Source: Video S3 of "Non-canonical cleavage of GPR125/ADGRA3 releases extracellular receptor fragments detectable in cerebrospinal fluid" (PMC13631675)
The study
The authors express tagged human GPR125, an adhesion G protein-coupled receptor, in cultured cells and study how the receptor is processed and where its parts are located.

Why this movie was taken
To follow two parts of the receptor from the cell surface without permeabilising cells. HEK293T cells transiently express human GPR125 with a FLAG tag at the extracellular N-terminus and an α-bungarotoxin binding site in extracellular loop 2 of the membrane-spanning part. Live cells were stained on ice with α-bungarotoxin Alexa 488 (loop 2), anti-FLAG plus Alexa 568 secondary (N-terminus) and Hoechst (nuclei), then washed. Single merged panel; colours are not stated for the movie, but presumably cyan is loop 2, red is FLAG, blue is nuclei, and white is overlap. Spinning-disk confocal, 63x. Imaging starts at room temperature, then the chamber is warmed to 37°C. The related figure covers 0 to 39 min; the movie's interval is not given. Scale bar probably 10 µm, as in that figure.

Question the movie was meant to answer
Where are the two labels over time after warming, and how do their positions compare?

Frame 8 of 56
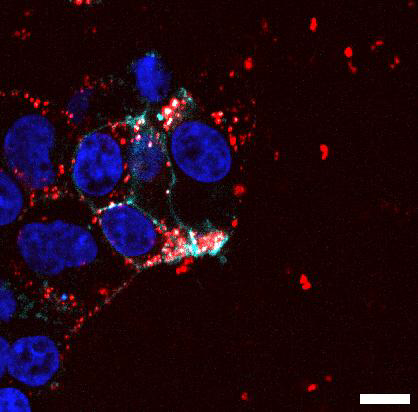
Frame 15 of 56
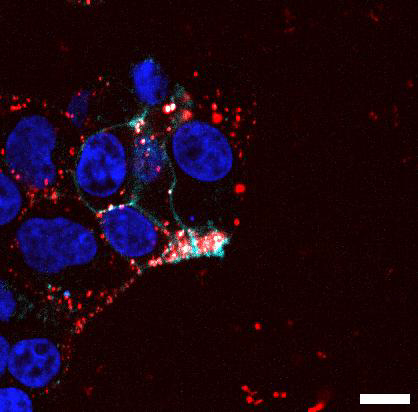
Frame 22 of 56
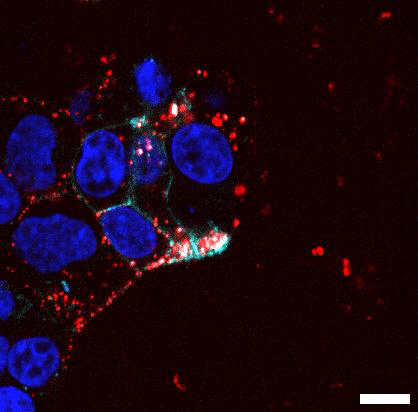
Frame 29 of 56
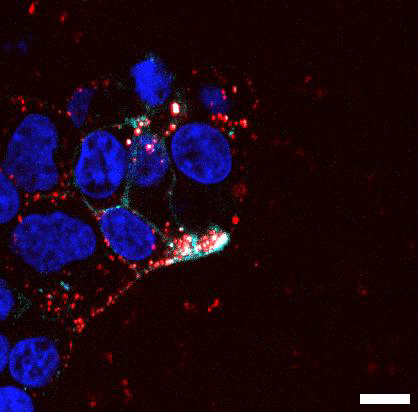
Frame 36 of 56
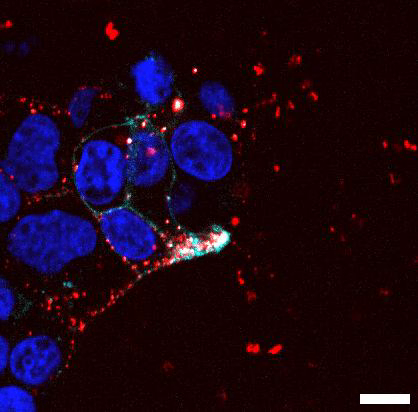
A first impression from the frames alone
Small loop 2-rich, FLAG-poor bodies recur beside FLAG-rich endosomes. Seen: a compact loop 2-rich spot lies beside the upper cluster for several early frames, then meets a double-labelled punctum at about frame 12. Similar spots recur among FLAG puncta at the cell edge around frames 13-14, 18-20, 25-35 and 39-43. They are punctate and sit among mobile bodies, so they differ from contact membrane. Inference: they could be carriers of membrane-spanning part alone, sorted from or joining endosomes that hold the N-terminus. Unequal antibody access or motion between channel exposures are the main alternatives. Lasting several frames argues against a single-frame offset.

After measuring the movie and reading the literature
Some receptor-core spots lack the N-terminal label
A few small bright spots in living cells carry the label on the membrane-spanning part of the receptor but little on its outer end; they are real, but the movies do not show them splitting from or fusing with the spots that carry both labels, and staining differences could explain them.

The tests that would decide the biology, namely an uncleavable receptor, an untransfected well and a non-antibody N-terminal label, are not in the files. The one test of sorting that could be run came out against it: of slow spots followed for six or more frames, 1 of 46 in this field and 0 of 148 in the second turned from double-labelled to FLAG-poor, and none went the other way. Fast spots are not covered.

The observation itself holds. GPR125 carries toxin on loop 2 of its membrane-spanning part and antibody on its N-terminal FLAG. In frames 2-10 a compact body beside the upper cluster is bright for loop 2 with no FLAG peak. It touches a double-labelled punctum at frames 11-12, and a loop 2 spot is visible on the far side at frame 13: contact, not proven fusion. At the outer edge FLAG-poor spots appear at frames 19-20, 25-29 and 31-35 in surroundings with almost no loop 2 signal, so these are not contact membrane. Frames 39-43 are weak: only frame 40 is clear. Four of five episodes therefore stand.

FLAG-poor detections are 416 of 1346 in this field and 797 of 3613 in the second. These repeat the same bodies. Of tracks lasting five frames, 15 of 17 and 23 of 38 touch persistent loop 2 signal, leaving 2 and 15 clear of it, and 7 of those 15 lie in FLAG-poor areas. The class is smaller and less specific than the raw counts suggest.

Persistent spots cannot be an exposure offset: channels agree within about half a pixel and spots move about one pixel per frame. Blue shows no excess. The FLAG-poor fraction falls with time, 34 to 22% and 30 to 12%, the opposite of progressive separation, though bleaching may contribute. The simplest reading is bodies that began FLAG-poor. They may hold cleaved receptor, since this construct sheds its N-terminal fragment (Fig S4), or receptor that was unstained or lost its calcium-dependent M1 antibody; toxin went on first. Off-target toxin also contributes in places.

The paper already says the fragments move separately and share only some vesicles. Its Figure 2 was not available. An independently recycling CTF was proposed for latrophilin-1. What is left is a modest, unexplained detail.

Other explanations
1. Uneven staining or antibody loss (35%). For: toxin was added 10 min before anti-FLAG M1, then a secondary; M1 was used on blots with added CaCl2 and is established to be calcium-dependent, so it may release in acidic, low-calcium endosomes (inference). Against release in view: only 1 of 194 slow tracks lost FLAG, and the FLAG-poor fraction falls. Unstained receptor remains possible.
2. Off-target toxin, debris or autofluorescence (20%). For: 22 and 113 FLAG-poor detections in the lower-FLAG half of each field; in field 2, 7 of 15 membrane-free tracks lie there. The FLAG-poor fraction is lowest where FLAG is richest (20% and 13%) and 100% in the poor half, partly circular. Against: density per area is about 42x and 11x higher in FLAG-rich areas, though loop 2 spots of all kinds are denser there. No blue excess (blue/green 0.92, 0.91; double spots 0.96, 0.99), against Hoechst-bound aggregates but not 488-only autofluorescence.
3. Motion between exposures or chromatic shift (<5% for persistent bodies). Against: offsets (0.22,-0.51) and (-0.10,0.13) px; tracks move about 1 px per frame with FLAG peaks mostly 4-20 px away. For brief spots: FLAG-poor fraction is 31% at zero lag, 36% at one-frame lag in field 1, 22% and 26% in field 2.
4. Membrane fold or contact patch (5%). For: 15 of 17 and 23 of 38 long tracks touch persistent loop 2 signal. Against for the edge spots: dark surroundings. Open for the upper body.

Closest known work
PMC13631675 (opened): nearest; same movies and the general claim that the fragments move separately. Differs: no loop 2-only bodies described in the passages read.
PMC6438917 (opened): latrophilin-1 review; NTF and CTF can behave as independent membrane proteins, with an 'independently recycling CTF' proposed. Differs: other receptor, no dual-label endosome movie in the passages read.
PMC12059339 (opened): cites constitutive clathrin-mediated ADGRA3 internalisation; passages read do not follow fragments.
PMC12300799 and PMC5852045 (not opened; abstracts): independent ADGRL1 fragments at the surface, and two EMR2 NTF types.
Left as new: only the existence and persistence of FLAG-poor, loop 2-positive GPR125 spots in 2 of 2 fields, cause unknown.

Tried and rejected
Rejected: frame misalignment, drift, chromatic offset, Hoechst-bound aggregates, dim FLAG clipped to zero (red floor about 20). Went against the reader's sorting idea: conversion test and falling FLAG-poor fraction. Weakly for it: a FLAG peak lies within 2.5-8 px of 45% and 41% of FLAG-poor spots, against 29% and 32% of random FLAG-poor points within 20 px; clustering of all spots in the same cytoplasm could give this, so I do not rely on it. Without the compactness filter the FLAG-poor fraction is 16% and 14%. Counts at threshold 60 in field 1 are 1.8, 1.6, 4.3, 2.1, 1.5 per frame, and fall from 9.8 to 1.6 in field 2. The automatic track of the upper body jumped to the double punctum at frame 11, so frames 11-13 were read from pictures.

